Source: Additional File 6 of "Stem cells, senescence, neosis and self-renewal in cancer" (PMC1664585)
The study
The authors discuss how cells behave when they reach the end of their limited capacity for mitosis, and how this may relate to the origin of tumour cells. They use video time-lapse microscopy to follow individual cells in culture, including large multinucleate or polyploid cells.

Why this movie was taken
It follows mouse embryo fibroblasts lacking p53 (p53-/- MEF/MGB), studied in culture as an example without carcinogen treatment. The passage number for this clip is not stated. It is a single greyscale, transmitted-light view with no fluorescent marker described. The printed clock runs from 9:10 AM to 5:10 PM on 5/11/98, about 8 h. The paper says images were taken every 5 min and the clip plays at 15 frames/s, but about 429 distinct frames in 8 h would mean roughly 1 min apart, so the interval is uncertain. No scale bar is given.

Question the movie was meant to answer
What do individual cells in an untreated culture lacking p53 do over several hours?

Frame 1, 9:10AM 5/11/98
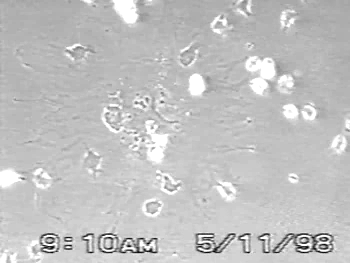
This is a sparse culture of mouse embryo fibroblasts lacking p53. Such cells normally spread on the dish through integrin adhesions and actin, crawl, and round up to divide. In other work, p53 halts or kills fibroblasts with damaged DNA. Whether it also stops cells that failed cytokinesis from cycling is disputed: in filmed mouse embryo fibroblasts, most tetraploid cells entered mitosis with or without p53, but those lacking it more often divided in a multipolar way (PMC3208627). Cells with doubled or multiple nuclei can therefore persist here and keep replicating DNA. The movie asks what such cells do when left untreated: stay still, divide, fragment or die.

At the start, the population is mixed. Several small cells are attached, with angular or tapered bodies, while others are rounded and bright because thick cells refract strongly. Rounding could mean mitosis, weak adhesion or death, and one frame cannot separate these; the close pair among them may be recent sisters, but that is a guess. Near the middle lies a granular, irregular cluster with dark-centred vesicles, a curved edge and bright rounded bodies against it. It is probably a very large, thinly spread cell, with faint fibrous lines around it hinting at extended cytoplasm, and possibly multinucleate. No nuclear boundary is clear enough to count, however, so a group of overlapping small cells and debris remains possible.

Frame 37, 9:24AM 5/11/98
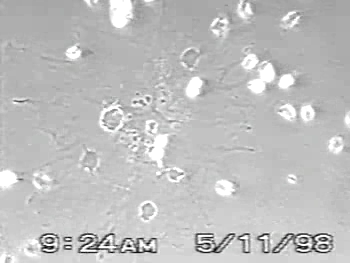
The small cells are remodelling their edges within minutes while barely travelling, so many are alive and contractile. The angular cell at upper left pulls in to a compact, refractile body, with thin strands still beside it. The cell above the central cluster stretches by 9:18, with a slender process reaching its bright neighbour, then is rounded by 9:24. Probably actin drives the extensions, and myosin contraction with loss of adhesion drives the rounding. Such quick reversal argues against mitotic rounding in that cell, and I see no division; the close pair stays two cells that flex independently.

The body at the left edge of the granular cluster rounds into a distinct, ringed outline while the vesicles beside it hardly move. This revises the earlier reading: that edge is more likely a separate small cell lying on or against the cluster than part of one giant cell. The quiet granules and faint fibrous lines could still belong to a large, flat cell, or to debris.

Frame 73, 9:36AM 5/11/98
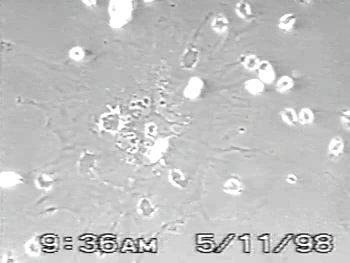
Several small cells are re-extending after the rounding just seen, so that rounding was a reversible contraction. The cell above the granular cluster elongates by 9:30 and by 9:36 trails a long, thin process toward its upper neighbour. The ringed cell at the cluster's left edge puts out short spikes, and the one below the cluster turns angular. Actin-driven protrusion with new adhesion probably drives this. The cell just lower left of the cluster fades to a faint outline, most likely flattening, though a focus shift could contribute.

The close pair moves together until nearly touching. They remain two cells, and contact alone does not make them sisters. The lower-right cell balls up at 9:30 and opens into a ring by 9:36, too fast for a full mitosis, and I see no division.

The vesicles at the cluster's core mostly hold their arrangement, while faint lines and a curved border show more clearly to its left. That modestly favours a large, thinly spread cell beneath the small ones, but its nuclei remain uncountable.

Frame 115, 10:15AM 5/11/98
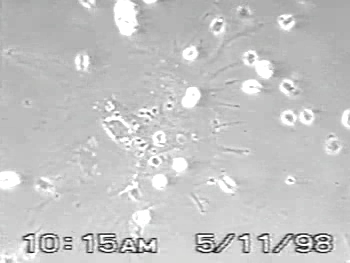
A very large, thinly spread cell now looks more likely beneath the cluster. Short, straight lines fan outward around its right and lower sides from 9:56, most clearly by 10:15, and fine lines well beyond it also point toward the cluster. Folds and stress fibres in one spread cell would converge like this; single spokes could still be processes of separate small cells, and no nuclei can be counted.

At the cluster's lower right, two bright bodies that already overlapped at 9:24 cover each other at 9:44, then stand apart as two spheres from 9:56. This is most likely two cells separating, not one dividing: I see no furrow, and their combined bright area hardly changes. The stretched small cell beside them stays traceable, lying against the lower sphere at 9:56 and alone as a ring by 10:09.

The flattened lower-left cell draws a thin arc toward the bottom cells by 9:44 and is only a faint, broad patch by 10:15. Other small cells continue their shape cycles: the one above the cluster flattens by 9:56 and is compact by 10:09, while the ringed cell at its left edge opens into a long outline. The upper-left cell develops a central line and looks two-lobed by 10:15, suggesting early cleavage or just reshaping.

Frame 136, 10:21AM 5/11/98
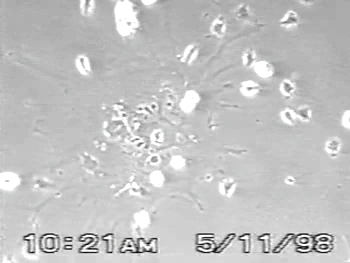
The fan around the cluster is being remodelled as part of a dynamic cell margin. In one roughly 6-min step, several right-hand spokes shorten or fade, while a spoke below joins a smooth arc curving back toward the bottom cell. This favours ruffles or folds at the edge of a large, thin cell over fixed processes of separate small cells, although focus could alter such faint lines. A faint curved contour also appears inside, below the bright two-lobed body; it could be a nuclear border or just a fold.

The ringed cell at the cluster's left edge loses its continuous outline, which breaks into beads with a bright bar on one side. Probably its cortex is contracting or blebbing, but fragmentation is possible.

The spread lower-left cell gathers back from a faint patch into a compact, granular oval. The upper-left cell becomes one tilted oval, still with its central line, so early cleavage now looks less likely. The cell above the cluster re-elongates and the close pair touch. The two spheres stay round and apart.

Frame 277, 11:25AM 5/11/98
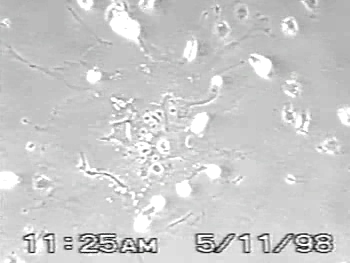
The most dramatic change comes from a small, slender cell. The lower-left cell, still a compact oval at 10:21, extends a long, curved process by 10:27 that reaches the angular cell near the bottom. The process bows outward, thickens by 11:07 and straightens by 11:25. This cell can be followed from the start, so actin-driven extension and then actomyosin tension along its length fit better than a margin of the large cell being drawn in. Grains scattered on its inner side could be membrane left during retraction, or debris.

The suspected large cell changes only locally: several right-hand spokes fade while long lines persist or sharpen at upper left, and the vesicles stay clustered, arguing against wholesale collapse.

Other small cells are also active. The angular bottom cell parts from the process by 10:35, joins the lower sphere and by 11:25 bridges it to another sphere below. The slit-marked cell right of the cluster moves toward it, then rounds with a long tail still reaching it. The lower-right cell becomes a sphere by 10:54 and then shows a process. The upper-left cell stays spherical from 10:54, compatible with mitosis, detachment or early death. The upper-right pair now overlap; fusion is not shown.

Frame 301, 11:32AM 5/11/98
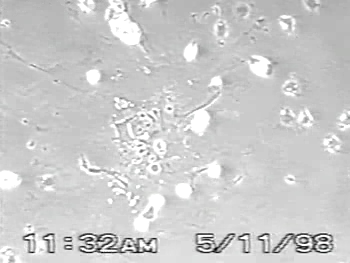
The suspected large cell's outer fibres become hard to see. Between 11:25 and 11:32, the fine lines outside the cluster at upper right, and others at upper left, mostly fade, with grains where the upper-right line ran, and the short rod below vanishes. Overall the visible lines point less strongly toward the cluster than a step earlier. Retraction fibres snapping or beading under tension would fit, but a focus shift or poor image quality could hide such faint lines. Inside, vertical folds on the cluster's right side dissolve into granules, while struts at left, where the small cell lies, regroup into a box-like outline. The vesicle core survives and a long upper-left line persists. No nuclei are countable.

The slender lower-left cell splays into separate strands, with bright bodies at its inner end, probably branched processes of a crawling cell, though shedding of fragments is possible.

The close pair separates into two rounded cells, so their overlap was contact, not fusion. The tail of the cell right of the cluster straightens, probably under tension. The two spheres and the upper-left cell remain round.

The recording holds at 11:25 before jumping, so that apparent stillness is not cellular rest.

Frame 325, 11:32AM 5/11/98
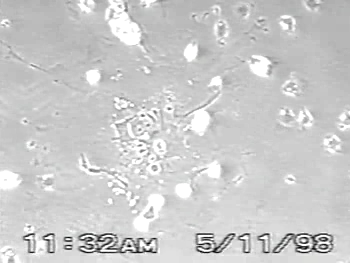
No biological time passes here: the clock stays at 11:32 and every cell keeps its position and outline, so the recording is holding a single moment. The rounded cells, the tail of the cell right of the cluster and the splayed lower-left cell therefore can't be called stable, and neither continued withdrawal nor a halt can be inferred.

The held view still shows a mixed state. The vesicle core and its box-like struts sit among scattered grains, while a few long, thin strands remain beyond them. This fits a large cell still anchored in places, though a broken-up cell or a group of small ones would look similar. Faint lines vary slightly in clarity even within this hold because of compression, so I would soften the earlier claim that fine fibres faded by 11:32: some may only have dropped below visibility. The splayed strands at lower left belong to the slender cell and say nothing about breakup of the large one.

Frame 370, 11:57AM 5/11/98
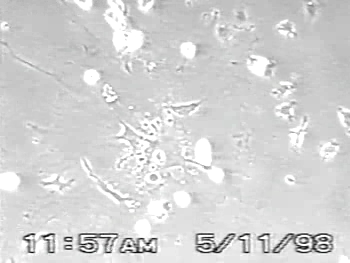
Several small cells rebuild their shape around a persistent vesicle core. The slender lower-left cell contracts to a short bar pointing toward the core by 11:44, yet by 11:50 it is a long arc again, its lower end near the bottom spheres. The box-like struts at the cluster's left become a scalloped edge, then spikes joined by inward-curving arcs, as expected where contractile cortex pulls between adhesions. A granular clump moves away toward the upper-left sphere, probably a separate cell or fragment.

At the cluster's upper right, the tailed cell recoils into a loop, lengthens into a rod by 11:50 and is flattening by 11:57. The bright cell below it moves down, mostly after 11:50, to meet the sphere that has regrown a straight process. The slit-marked cell above the cluster becomes a sphere by 11:50.

The bottom spheres part by 11:44, but the bridge between them was a small third cell, which stays with the upper sphere and by 11:57 has shifted to its other side. That was contact, not division. The upper-left cell has now stayed round for over an hour, making normal mitosis less likely.

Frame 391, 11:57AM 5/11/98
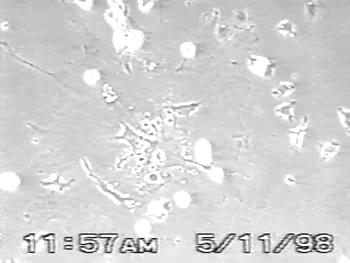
The clock stays at 11:57 and every cell keeps its place and outline, so the recording is again holding one moment. The stillness says nothing about whether the large structure has stopped remodelling or the rounded cells have settled.

The held view does clarify how some cells are attached. The small round cell above the cluster has a thin process running down from it, so it is probably still tethered to the dish and has not come loose; the process sharpens because of compression, not growth. The slender lower-left cell has two bright edges flanking a dark centre and runs unbroken from a forked tip to beaded material near the bottom cells, as a narrow cell stretched between adhesions would. A faint line between the departing granular clump and the cluster could be a residual tether, so complete separation of that clump is not established. Nuclei remain uncountable.

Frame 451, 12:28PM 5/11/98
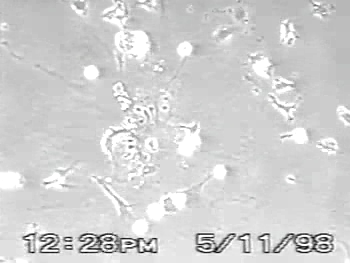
The slender lower-left cell extends an arched end to touch its left neighbour by 12:15, then lets go and shortens to a forked bar by 12:28. The granular clump has turned back and lies against the cluster's upper edge, so its earlier departure was not shedding.

At the cluster's left, the spiked edge pushes outward into a broad loop by 12:15, then contracts into a thick arc curled around the vesicles, probably protrusion followed by actomyosin contraction. This could be a small cell wrapping the core or the large cell's margin; the vesicles persist, but no nuclei can be counted.

The arched cell at right merges outlines with the bright oval cell by 12:09, and their joint outline then extends and crumples. Contact is clear; fusion is not. Near the bottom, the small third cell that had lain against one sphere now bridges it to the next sphere from 12:03, making a new bottom pair, while the lowest sphere stays apart. A thin process links this pair to the right-hand sphere by 12:21. Cells meeting in changing combinations argue against sisters left by a division. The upper-left sphere stays round, still compatible with arrest, detachment or early death.

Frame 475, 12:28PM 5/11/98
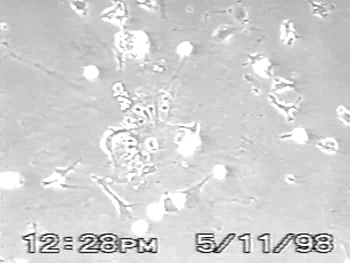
No biological time passes here: the clock stays at 12:28 and every cell keeps its position and outline, so the halt says nothing about whether contraction or migration has paused.

The held view does clarify some contacts as compression eases. The right-hand sphere's process forks, one branch reaching the bottom pair and the other ending on open dish, so it is probably an adhesive process anchored at two points, which fits a living, attached cell better than a bridge left by division. The bright cell at the cluster's right keeps a small ringed body distinguishable at its left side, so contact or a vesicle remains as plausible as fusion. The thick arc at left continues as a thin line down beside the vesicles, suiting either a wrapping cell or the large cell's margin. Nuclei remain uncountable.

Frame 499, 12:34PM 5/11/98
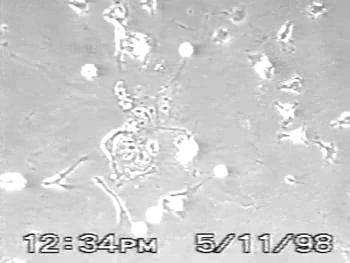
Several cells are spreading or reaching out again, so active adhesion and contraction continue across the culture. At far right, the sphere with a short tail opens into a star and its ringed neighbour elongates to meet it end to end. Spreading from a sphere within about 6 min suggests reversible contraction rather than mitosis or death. The slender lower-left cell lengthens, and one branch of its fork touches the bottom sphere, while its left neighbour draws into a clean Y.

In the cluster, the arc at left sharpens into an angular edge and the loose lower vesicles gather along a beaded border. Contractile cortex enclosing the vesicles would fit, whether it belongs to a large cell or a wrapping one. The bright cell at right loses its upper spur but gains a long, thin line toward the cluster's top, possibly a tether.

The process between the right-hand sphere and bottom pair is now thickest near the pair and fades toward the sphere, so my assigning it to the sphere is less secure. The upper-left sphere gains a dark centre and rougher rim, but shows no division.

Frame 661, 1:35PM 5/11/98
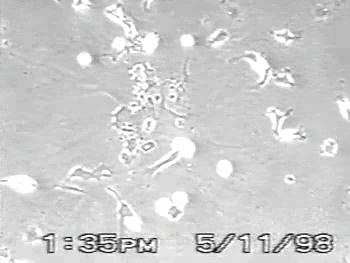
The vesicle core is being rearranged and moved. The rounded enclosure around the vesicles opens between 12:46 and 12:58, leaving them in a loose column, and the two dark-centred bodies slide most of a round-cell diameter toward the upper cells by 1:35. The arc at left detaches its lower arm and becomes a spiky polygon with a flat, grey interior by 1:04, then contracts and re-extends. Such independent shape cycles favour a separate small cell that had wrapped the vesicles. The granular clump above swells into grape-like lobes, probably blebs or vesicles, and a slender cell from the upper group lies along it from about 1:10.

The process under the small sphere above the cluster comes away by 1:23 and keeps bending on its own. It is either a slender cell that had lain against the sphere or a detached piece of it, so my tether reading is weaker.

The right-hand sphere keeps its process after losing the bottom pair, then withdraws it by 1:10, so my first assignment to the sphere was right. The bright cell beside the cluster leaves its small ringed neighbour behind, arguing against fusion there, and repeatedly sends processes downward. The slender cell and its left neighbour join at 1:23 and part by 1:35. The upper-left sphere remains undivided after more than 2.5 h, making normal mitosis unlikely.

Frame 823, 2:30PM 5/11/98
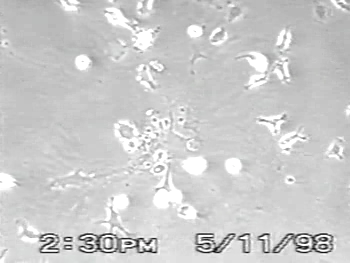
The granular cluster reverses and travels as a unit. Its vesicles, hooked line and small ringed body all shift toward the bottom cells by roughly 1.5 round-cell diameters in 55 min, largely keeping their arrangement, and the bright cell beside them shifts the same way, while the upper-left sphere and the small ring at right barely move. That coherent movement supports one large, thin cell carrying them, probably as vacuoles or ingested bodies, though a tethered aggregate could be dragged the same way. No nuclei can be counted.

The downward process I gave to the bright cell is probably a separate slender cell: it elongates by 2:06, loses contact with the bright cell by 2:24 and joins the bottom pair. The process that came away from the small upper sphere also acts independently, branching and touching the crescent-shaped cell at 2:06.

The granular clump comes apart. An angular body leaves the cluster by 1:59 carrying a bright, lobed piece, and a small lobed remnant stays on the cluster's upper edge and dwindles by 2:30. The angular body could be the slender cell that lay along the clump, which would make the lobed pieces a dying cell or shed blebs.

A rounded cell near the upper group turns grey and granular from 1:53, then faint, through either spreading or lysis. The upper-left sphere stays round and undivided.

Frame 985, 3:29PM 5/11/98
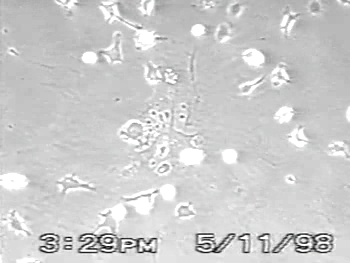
The large cell, if that is what carries the vesicles, has stopped travelling toward the bottom cells. Its two dark-centred vesicles, hooked line and ringed body keep their arrangement and drift back only slightly, so any net pull on them is now weak. The other dark-centred bodies become more sharply arranged like spokes facing the cell at the cluster's left, as organelles or small nuclei around a common centre might be, though nuclei remain uncountable. Fine grains persist along the right edge. The cell at left closes from a polygon into a thick ring around a grey disc, which could be its own nucleus-bearing centre or engulfed material.

The faint, granular cell near the upper group regains its edges and, by 3:29, extends processes and touches the upper-left sphere. This favours earlier flattening over lysis. The angular body and the lobed piece pull together into one rough mass around 2:39, then lie side by side from 2:58, the body changing shape while the piece stays lobed, so a living cell beside a dying one or a fragment now looks likely. The free process above the cluster straightens into a rod by 2:51.

The slender bottom cell swings away from the cluster, bridges its left neighbour at 2:45, then repeatedly contracts and extends. The upper-left sphere still does not divide.

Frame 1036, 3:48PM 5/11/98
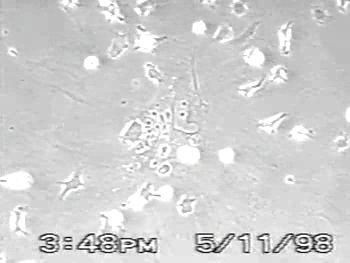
The lobed piece of the granular clump probably breaks up. It still adjoins the shape-changing body at 3:36, but by 3:42 it has gone, leaving beads trailing toward the cluster and a faint small ring on the other side. That pattern fits a dying cell shedding fragments and strengthens the fragmentation reading, although detachment or movement out of focus remains possible. The neighbouring body stays intact and keeps changing shape.

The vesicles in the suspected large cell hold their pattern while the hooked line curls into a rounded loop, perhaps a remodelled fold. The cell at their left stretches by 3:36, rounds, then becomes angular by 3:48. Its grey centre deforms with the rim, so I now favour its own flattened interior over engulfed material.

Small cells remain contractile: two right-hand cells part and rejoin, while the pair below alternately round and spread. The long process between two upper cells retracts by 3:48. The upper-left sphere loses its neighbour's contact and remains undivided after nearly 5 h.

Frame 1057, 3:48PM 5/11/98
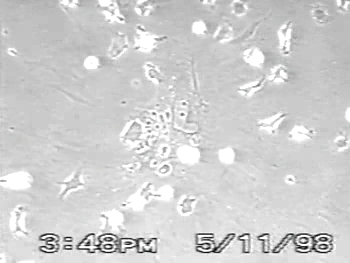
No biological time passes here: the clock stays at 3:48 and every cell keeps its place and shape. The pause is therefore no evidence that contraction, fragmentation or migration has stopped.

The held view does refine two readings. Between the two upper cells the gap is clear, and a short dark stub remains on the bright one, so the process really did let go and withdraw into its own cell. A different tapered line nearby, beside a small ringed cell, fades into a very thin extension and is probably still attached. In the suspected large cell, the hooked line appears to border an L-shaped area containing the two dark-centred bodies. That could be a lobed nucleus with nucleoli, but a folded margin or a vacuole-filled pocket would look much the same, and the bright halos around the bodies suit vesicles better. I still cannot count nuclei.

The beads left where the lobed piece disappeared remain separate spots in a loose trail, compatible with cell fragments.

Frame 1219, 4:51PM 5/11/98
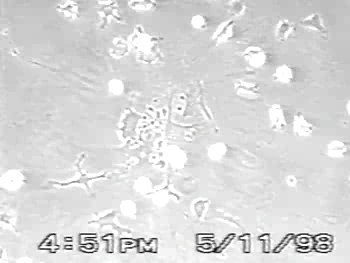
The suspected large cell still holds its vesicles in place while its margin and neighbours keep moving. The hooked line has straightened by 4:51, and an oval outline now encloses the two dark-centred bodies. This resembles a nucleus with two nucleoli more than the earlier L-shape did, though a vacuole-filled pocket remains possible and nuclei still can't be counted. The fine lines at upper left sharpen into a long, roughly parallel set that points toward the cluster, which would suit tension folds in a broad, thin cell.

The rod at the cluster's right, once the process under the small upper sphere, slides down beside the cluster, touches a sphere at 4:32, shortens, then lengthens again. After hours of independent movement it is probably a slender cell, though a motile fragment without a nucleus is possible. The lower-left cell contracts at 4:13, then sends a long arm to the cluster's beads by 4:45. The shape-changing body above joins the bright upper cell, without proof of fusion.

The upper-left sphere shifts steadily toward the cluster, so it is not fixed in place, yet remains undivided after nearly 6 h.

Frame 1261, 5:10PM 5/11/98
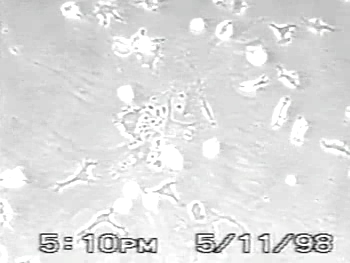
The large cell, if that is what carries the vesicles, ends the recording with its vesicle core intact while small cells around it keep changing shape. The oval outline around its two dark-centred bodies has opened back to an L by 5:10, so I would weaken my nucleus reading; a fold beside vesicles fits as well.

The lower-left cell lets go of the beads by 4:58 as a Y, stretches an arm back to their edge by 5:04, then shortens. Its neighbour at the cluster's left turns angular, scalloped, then angular again. Repeated actin protrusion and myosin contraction probably drive both. Two right-hand cells lengthen into rods and the far-right cell stretches out, so respreading continues.

The upper-left sphere shows a small projection at 5:04 and reaches the left cell's edge by 5:10, still undivided after more than 6 h. Across these 8 h, I see vigorous shape change and probable fragmentation, but no convincing division or proof of multiple nuclei.

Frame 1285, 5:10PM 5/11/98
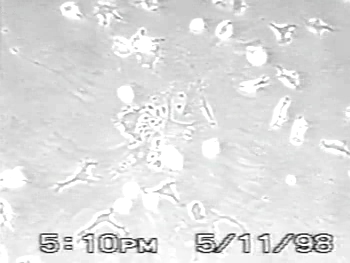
No biological time passes here: the clock stays at 5:10 and every cell keeps its place and outline. The recording ends on a held moment, which is no sign that the culture has come to rest.

The held view adds small refinements. The long line at upper left can be followed from a small bright body near the edge toward the cluster, so it could be a retraction fibre or drawn-out process of that cell. The many finer lines around it still converge on the cluster, however, as they did in the morning, and that pattern suits tension folds in one broad, thin cell. The rod at the cluster's right has a complete outline with clear dish on its outer side, which suits a separate slender cell.

The large cell therefore remains probable rather than shown: its vesicle core and the L-shaped line persist, but nuclei can't be counted. The upper-left sphere's fate is also unresolved, with arrest, poor adhesion and early death all still possible.

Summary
Fibroblasts move by pushing out actin-driven processes, gripping the dish and contracting with myosin. In this p53-lacking culture, small cells ran this cycle repeatedly for 8 h: they rounded by 9:24, re-extended by 9:36, and were still lengthening or branching at 5:10. Pairs touched and parted without proven fusion. Among them lay a cluster of dark-centred vesicles, probably carried by one large, thin cell. Fine lines converged on it from several round-cell diameters away; they dimmed around 11:32 but were clear again by afternoon and at the end. The vesicles were rearranged between 12:46 and 1:35 while shifting toward the upper cells, travelled back past their starting place toward the bottom cells by 2:30, then drifted partway back, staying clustered. A separate small cell probably wrapped their left side. A granular clump above came apart from 1:59, and its lobed piece disappeared into beads between 3:36 and 3:42, probably fragmentation. One sphere stayed round from 10:54 to 5:10 without dividing. No clear division was seen. Missing p53 may permit damaged or polyploid cells to persist, but this movie does not test that.

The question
Partly answered. Individual cells mostly stay active: they round, respread, extend processes, and make and break contacts, as the 9:10, 11:25, 12:28, 3:29 and 5:10 frames show. One piece probably breaks up (3:36 to 3:42), and one sphere persists undivided (10:54 to 5:10). The two bright spheres that stand apart at the cluster's lower right at 9:56 were most likely two overlapping cells already at 9:24, so they are not evidence of division. The fate of the large structure, including whether it is multinucleate or gives rise to small cells, is not answered: no nuclei could be counted and no birth of a small cell was seen. Without p53-positive cells alongside, nothing here can be attributed to p53 loss.

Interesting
1. The upper-left sphere stayed round for over 6 h, yet had shifted to the cluster's edge by 5:10. It could be arrested in mitosis, poorly attached or dying. I am confident of the rounding, not the cause. Histone-GFP with a caspase or membrane-integrity dye would separate these.

2. The vesicle core kept together despite changing surroundings, and two dark-centred bodies sat beside a hooked line that framed an L-shaped area by 3:48. This could mean vacuoles, engulfed cells or a nucleus with nucleoli. Confidence in any one is low. DNA, membrane and LAMP1 labels with confocal imaging would tell, and would show whether one giant cell exists.

3. A thin process under a small sphere above the cluster came away by 1:23, then branched, straightened into a rod and moved down beside the cluster by 4:32. The separation and later movement are fairly certain; whether it is a slender cell or a motile fragment without a nucleus is a guess. A DNA label would decide.

4. Small cells repeatedly touched the cluster, and one probably wrapped it for hours. They might be clearing debris, adhering by chance, or be offspring of the large cell. Contact is fairly certain; its purpose is a guess. Differently labelled, mixed cells would test engulfment and fusion; photoconverting the large cell would test descent. Comparing p53-positive cells would show whether p53 matters.

